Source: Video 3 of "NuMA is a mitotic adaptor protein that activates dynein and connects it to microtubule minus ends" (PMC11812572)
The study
The authors use purified proteins and TIRF microscopy to test how the human mitotic protein NuMA interacts with microtubules and with the motor dynein.

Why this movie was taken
It tests NuMA on microtubule ends freshly made by laser cutting, with no other microtubule-binding proteins added. There are no cells. Microtubules grow from stabilised GMPCPP seeds fixed to glass, with 10 µM Atto647N-labelled pig brain tubulin (magenta; seeds bright, grown parts dim) and 40 nM full-length human mScarlet-NuMA (green). Growth was allowed for about 3 min, microtubules were cut at several sites, and fresh mix was flushed in immediately afterwards during imaging, at 30°C. Yellow asterisks mark laser cut sites. Single two-colour panel. Scale bar 5 µm. The printed clock runs from 0 to 13 min in the frames supplied; the caption instead describes mm:ss and gives 5 fps acquisition, so the frame interval is uncertain.

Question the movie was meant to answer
How does the NuMA signal behave at microtubule ends created by laser cutting, and does it differ between the two new ends?

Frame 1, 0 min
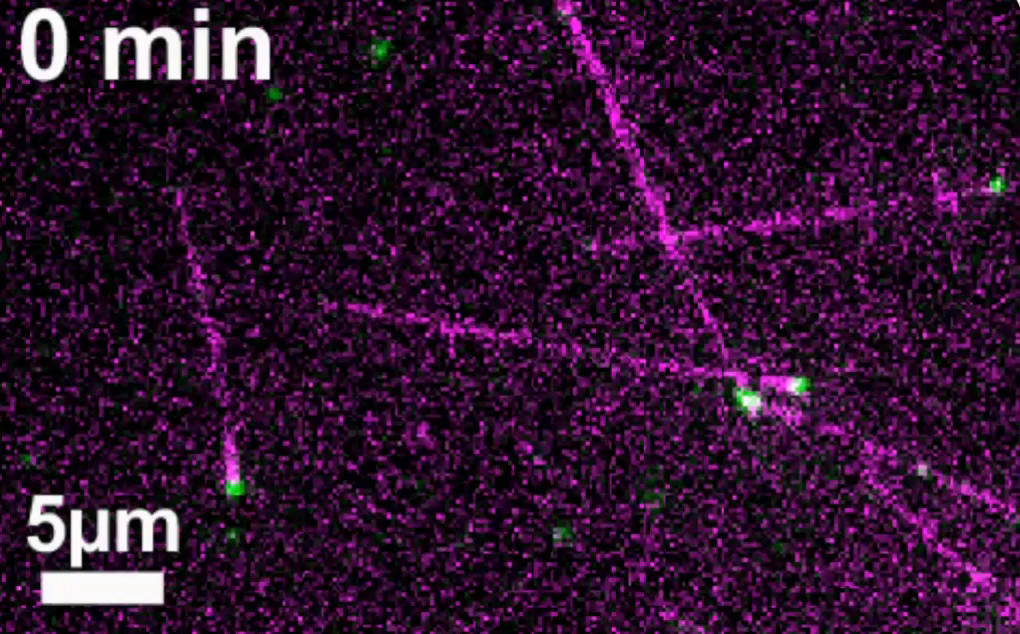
This is a stripped-down system of microtubules and NuMA, with no cells, motors or other microtubule-binding proteins. GMPCPP seeds resist disassembly and template growth of tubulin into polar polymers, with a fast-growing plus end and a slower minus end. In dividing cells NuMA gathers at spindle poles, where minus ends are concentrated, and works with dynein to focus them. Here, any end preference must come from NuMA and the microtubule themselves. Laser cutting will give each filament a new plus end and a new minus end within its grown lattice, away from the seed. In other work on pure tubulin, new plus ends usually shrink after severing while new minus ends are more stable, so the two could offer NuMA different targets.

No cut is marked yet, and NuMA already sits at particular ends rather than along the lattice. On the microtubule standing apart, mScarlet-NuMA forms a compact spot at the outer tip of the bright seed, while a long, dim extension grows from the other side. A similar spot caps a seed in the central cluster, beside a second bright one whose polarity is harder to assign because filaments cross there. The long extensions are probably plus-end growth, making the NuMA-bearing tips minus ends, but one frame cannot prove this. Isolated NuMA spots off the microtubules are probably stuck to glass.

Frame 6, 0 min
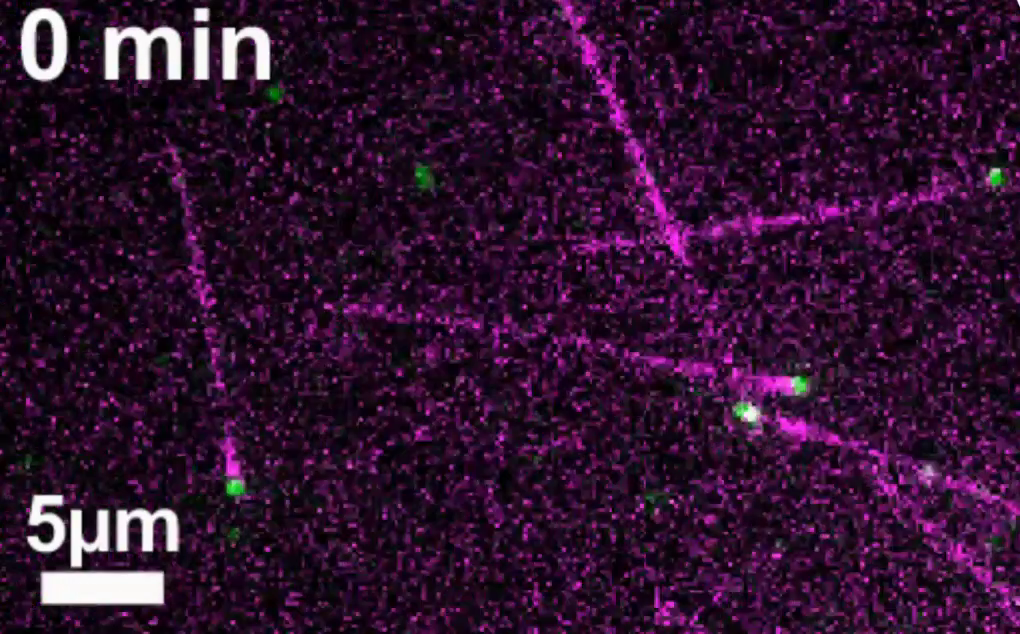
The microtubules are still turning over by dynamic instability, while NuMA holds its place at one end of each. The steep filament crossing the upper field loses its dim extension, about 5 µm, back to the brighter stretch. This stretch is probably its GMPCPP seed, which cannot readily disassemble. With no cut marked, this is most likely a spontaneous plus-end catastrophe, although the faint extension could have swung out of the TIRF field. The isolated microtubule's NuMA-free tip seems to reach further, by roughly 1–2 µm, but it is barely above background.

The lost extension ended beside the second central NuMA spot, yet that spot remains, so NuMA there belongs to another microtubule. A bright seed now shows running from this spot toward the lower right, so the lower-right filament probably has its capped minus end here and grows away from the cluster, opposite to the central microtubule. NuMA also persists at the other seed tips, supporting stable binding at probable minus ends. Some off-filament spots vanished and another appeared, so not all are stuck to glass as I suggested; some are probably drifting NuMA clusters.

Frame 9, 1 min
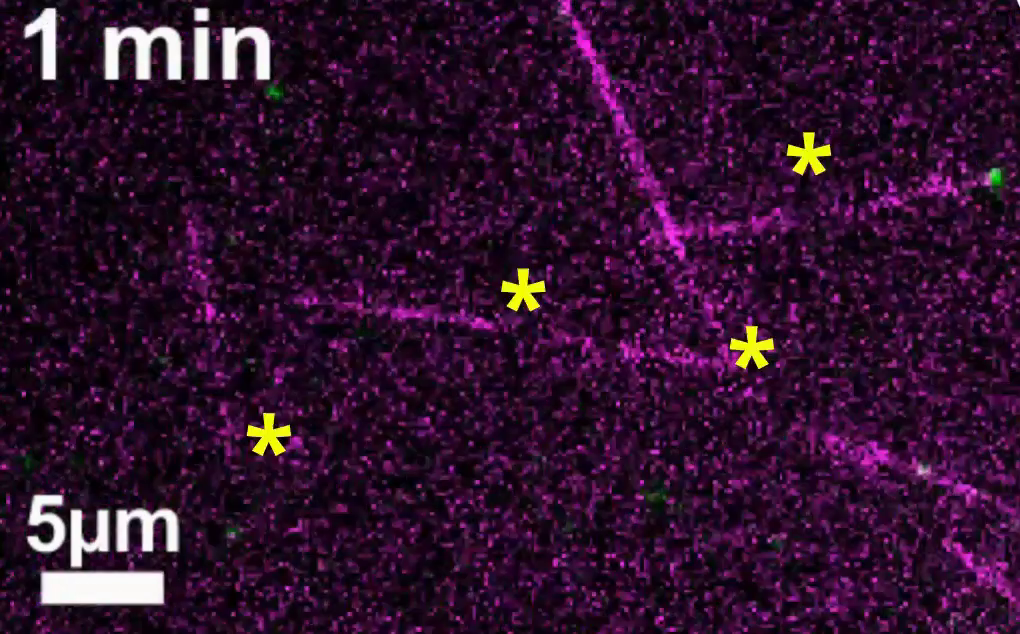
The filaments have now been severed, leaving new ends within the grown lattice, and none carries a visible NuMA spot yet. On the central microtubule, which probably grows away from its former NuMA-capped seed, the outer fragment still reaches the cut, as expected of a stable new minus end. The facing probable plus end lies slightly further back, though the laser may have removed that stretch. The lower-right filament has also lost its capped, cluster-side end: it now starts about 4 µm further back, so its cut-facing tip is probably another new minus end.

The NuMA caps on the isolated microtubule and in the central cluster vanish together with the nearby bright seed segments. GMPCPP seeds should not depolymerise this fast, so laser damage, bleaching or detachment during the flush is likelier than NuMA simply unbinding. NuMA persists at the upper-right filament's far end, outside its cut.

Old plus ends respond differently. The central outer fragment's tip has grown by 1–2 µm and the steep filament has regained most of its dim extension, whereas the upper-right filament's dim tip has lost about 3 µm, back to the steep filament. NuMA's absence from the new ends may mean that recruitment takes time after the exchange of solution.

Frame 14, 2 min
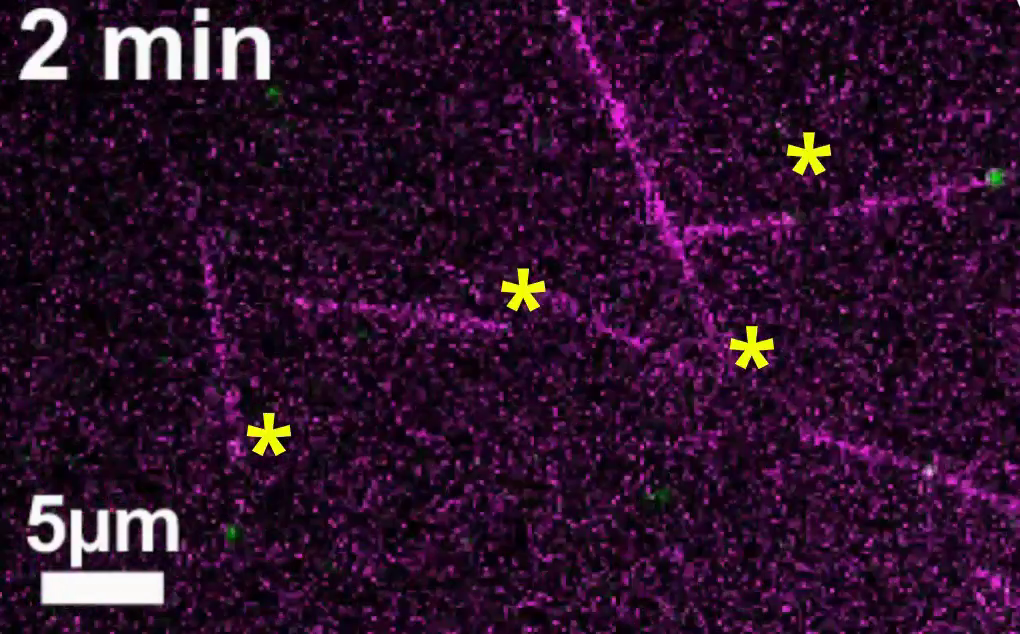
The severed microtubules are still exchanging tubulin, and several ends facing the cuts have extended rather than undergoing runaway loss. On the upper-right filament, the outer fragment keeps its NuMA cap at the far, probable minus end, while its cut-facing probable plus end reaches about 1–2 µm closer to the cut. The steep filament holds the dim extension it regained, consistent with rescue or renewed growth from the seed. The isolated microtubule's lattice is visible again down to its cut, too fast for minus-end growth, so this end had probably lifted out of the TIRF field.

NuMA has not clearly loaded onto any new end. The upper-right inner fragment's probable new minus end shows at most a trace near background, so recruitment is either slow or still below detection.

The central fragment between two cuts has shifted and its far part has faded; having probably lost its anchor, it may be swinging out of the TIRF field. The NuMA spot just beyond the isolated microtubule's cut was there before the cut and no lattice connects it to that filament, so it is probably NuMA on the glass.

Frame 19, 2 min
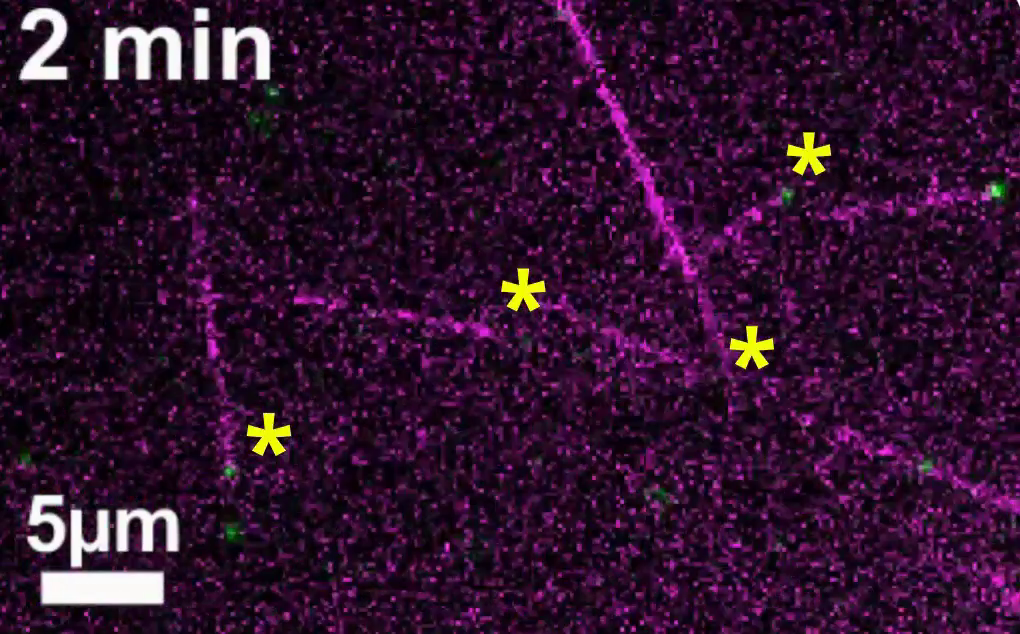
NuMA has now loaded onto two of the ends made by cutting, and both are probable new minus ends. On the upper-right filament, the inner fragment's trace has become a distinct spot at its tip. The fragment has swung by about 1 µm and the spot has moved with it, so NuMA is bound to the microtubule rather than to glass. The facing probable plus end, across the same cut, has no visible spot, while the outer fragment keeps its original cap at the far minus end.

The isolated microtubule also gains a spot at its cut-facing end, the side that lost its capped seed. The separate spot beyond the cut persists, so this is new binding rather than that spot moving over.

With no dynein or other partner present, NuMA probably recognises a feature of the exposed minus end itself, and a seed is not required. Recruitment is not uniform: the central outer fragment's probable new minus end still lacks a clear spot.

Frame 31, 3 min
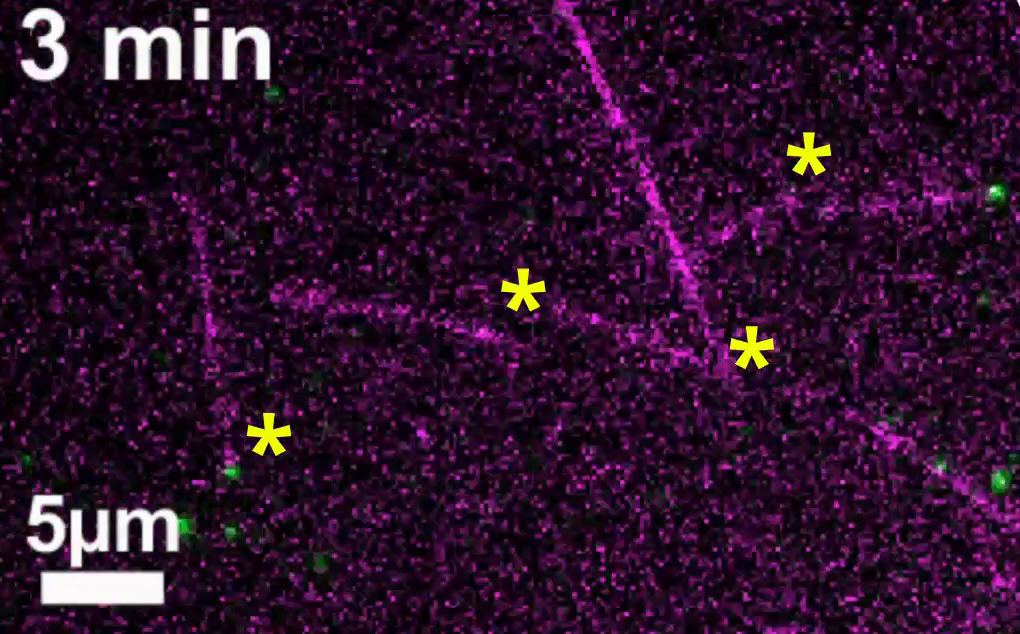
NuMA is holding and probably accumulating at one new minus end while its hold on another looks weaker. On the isolated microtubule, the mScarlet-NuMA spot stays at the cut-facing tip and becomes brighter, with little sign of that end shortening. NuMA may be adding molecules there, perhaps as clusters, while the end stays stable. Several new off-filament spots also appear, so clusters are probably reaching the surface.

On the upper-right inner fragment, the spot dims and is no longer clear by 3 min. This loose tip also fades and shifts, so it may have left the TIRF field, although unbinding is possible. The outer fragment's probable plus end has grown across most of the gap without a visible NuMA spot, and its far minus-end cap persists.

The fragment between the two central cuts is visible again, supporting motion out of the TIRF field rather than disassembly. It and the central outer fragment still lack clear NuMA spots, so recruitment remains uneven.

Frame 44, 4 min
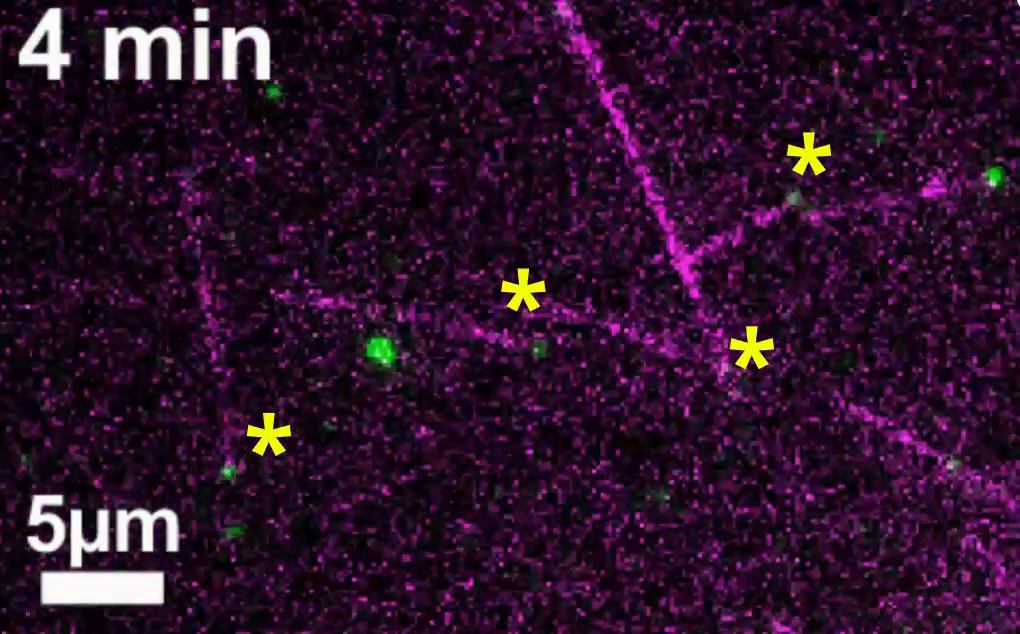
NuMA is occupying more of the probable new minus ends, and its signal comes and goes with the motion of the loose tips. On the upper-right inner fragment, mScarlet-NuMA is visible again at the cut-facing tip as the lattice beneath it reappears. The loss at 3 min was therefore probably the tip leaving the TIRF field, although rebinding is possible. The outer fragment's probable plus end has nearly reached that tip, yet the spot still sits on the inner fragment's side. The outer minus-end cap persists.

The central outer fragment, bare until now, gains a weak spot at or just beyond its cut-facing probable minus end. It recurred before 4 min, so slow recruitment is plausible. The fragment between the central cuts shows only a trace at its inner end.

The isolated microtubule keeps its NuMA, without clear further brightening. Several off-filament spots have gone and a large cluster has appeared beside the central filament, suggesting brief surface encounters rather than end binding.

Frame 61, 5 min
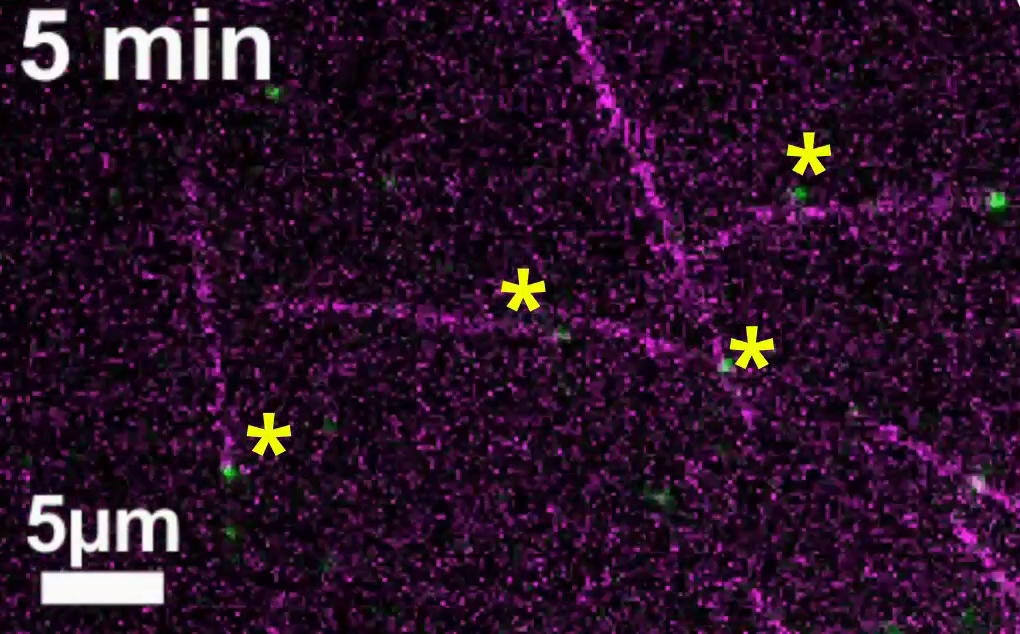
NuMA is now accumulating at a third cut. The trace at the inner, probable minus end of the fragment between the central cuts strengthens progressively into a distinct spot, suggesting slow recruitment rather than one cluster landing. The steep filament's extension passes very close by, so binding to its side remains possible. That extension reaches about 2 µm beyond the spot without carrying a spot at its own probable plus end, so NuMA is not following this growing tip.

The central outer fragment keeps its weak NuMA spot, which moves about 1 µm across the cut site toward the facing fragment. Slow minus-end growth with NuMA riding the tip would explain this, although pivoting could contribute. On the upper-right filament, the probable plus end has closed the visible gap, yet NuMA stays beside the inner fragment's tip rather than spreading along the lattice. The isolated microtubule's spot is stable, whereas the large off-filament cluster has left, reinforcing the difference between sustained end binding and passing surface encounters.

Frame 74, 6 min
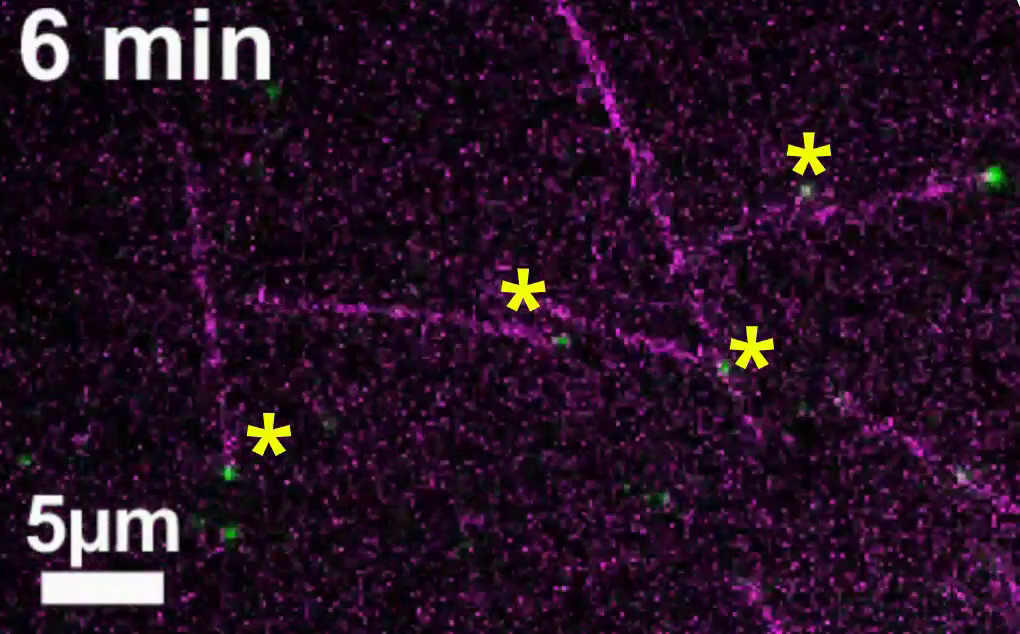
NuMA is staying on the new minus ends even as opposing plus ends grow past them, a clear sign that it distinguishes the two. At the cut between the central outer fragment and its neighbour, the neighbour's probable plus end lengthens by about 2 µm and now runs alongside the outer fragment's tip, bare of NuMA. The outer fragment's lattice now reaches visibly up to its NuMA spot, so this spot marks the fragment's end, and the overlap shows that NuMA neither transfers to the passing plus end nor spreads along its lattice. At its other end, the outer fragment's plus end keeps creeping toward the isolated microtubule without NuMA.

The upper-right outer fragment swings about 1 µm together with its minus-end cap, while the inner fragment's NuMA stays near the cut. NuMA also persists on the isolated microtubule and at the right-hand central cut, although the steep filament still complicates that last site.

A weak, flickering NuMA signal is also present at the lower-right filament's cut-facing tip. Because this filament's lost, NuMA-capped seed lay on the cut side, the tip is probably a fifth new minus end beginning to recruit NuMA, although a passing cluster could look the same.

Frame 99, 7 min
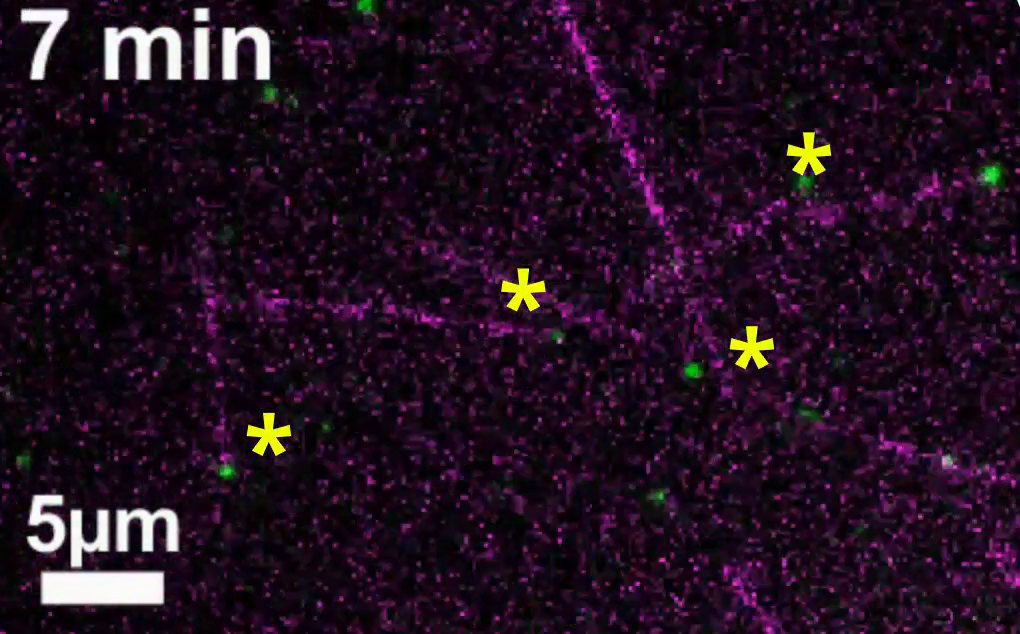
The plus ends keep turning over while NuMA stays at the other ends. On the isolated microtubule, the NuMA-free, probable plus end shortens by about 4 µm, largely as one rapid step consistent with catastrophe, yet the cut-facing end keeps its NuMA and barely moves. Other bare plus ends advance: the central outer fragment's has grown about 2 µm to meet the isolated microtubule, and the upper-right inner fragment's, stalled at the steep filament since the cutting, now extends 2–3 µm beyond it.

At the right-hand central cut, the steep filament's extension fades back past the NuMA spot, which persists and shifts about 1.5 µm toward the central fragment, then lies clear of the steep filament as that extension begins to return. NuMA therefore probably belongs to the central fragment's minus end rather than to the steep filament's side. A faint, NuMA-free lattice diverges beyond the other central cut, possibly the neighbour's plus end grown past it.

On the lower-right filament, the weak spot becomes more consistent and follows the swinging cut-facing tip, making a chance encounter less likely and supporting slow recruitment to this probable new minus end. By 7 min the spot lies ahead of the visible lattice, so the tip may have lifted or NuMA detached.

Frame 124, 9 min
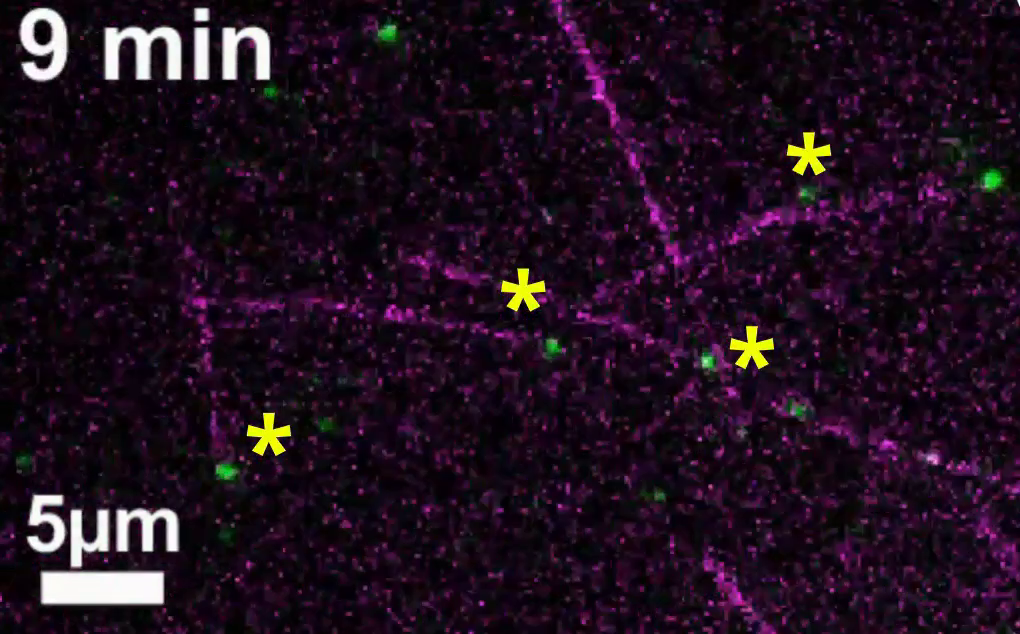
NuMA stays on the cut-made minus ends while plus ends around them grow. At the right-hand central cut, the steep filament's extension regrows past the NuMA spot and by 9 min reaches about 2 µm beyond it, though faintly; the spot stays to one side on the central fragment's tip. This second pass strengthens its assignment to that minus end. A weak NuMA signal has just appeared at the steep filament's own plus-end tip, so plus ends may not be wholly excluded. The NuMA-free lattice beyond the other central cut is clearer and in line with the neighbour, and its tip creeps outward by less than 1 µm, supporting plus-end growth past the occupied minus end. The isolated microtubule regains about 2 µm, consistent with rescue, and the upper-right inner fragment's bare plus end advances another 1–2 µm toward the central fragment.

The central outer fragment's NuMA brightens markedly, whereas the isolated microtubule and the upper-right filament keep theirs without clear gain.

The lower-right filament's lattice reappears almost up to its cut-facing spot, so the tip had probably lifted rather than lost NuMA. The spot is now steady and somewhat brighter, as expected if this probable minus end is still accumulating NuMA.

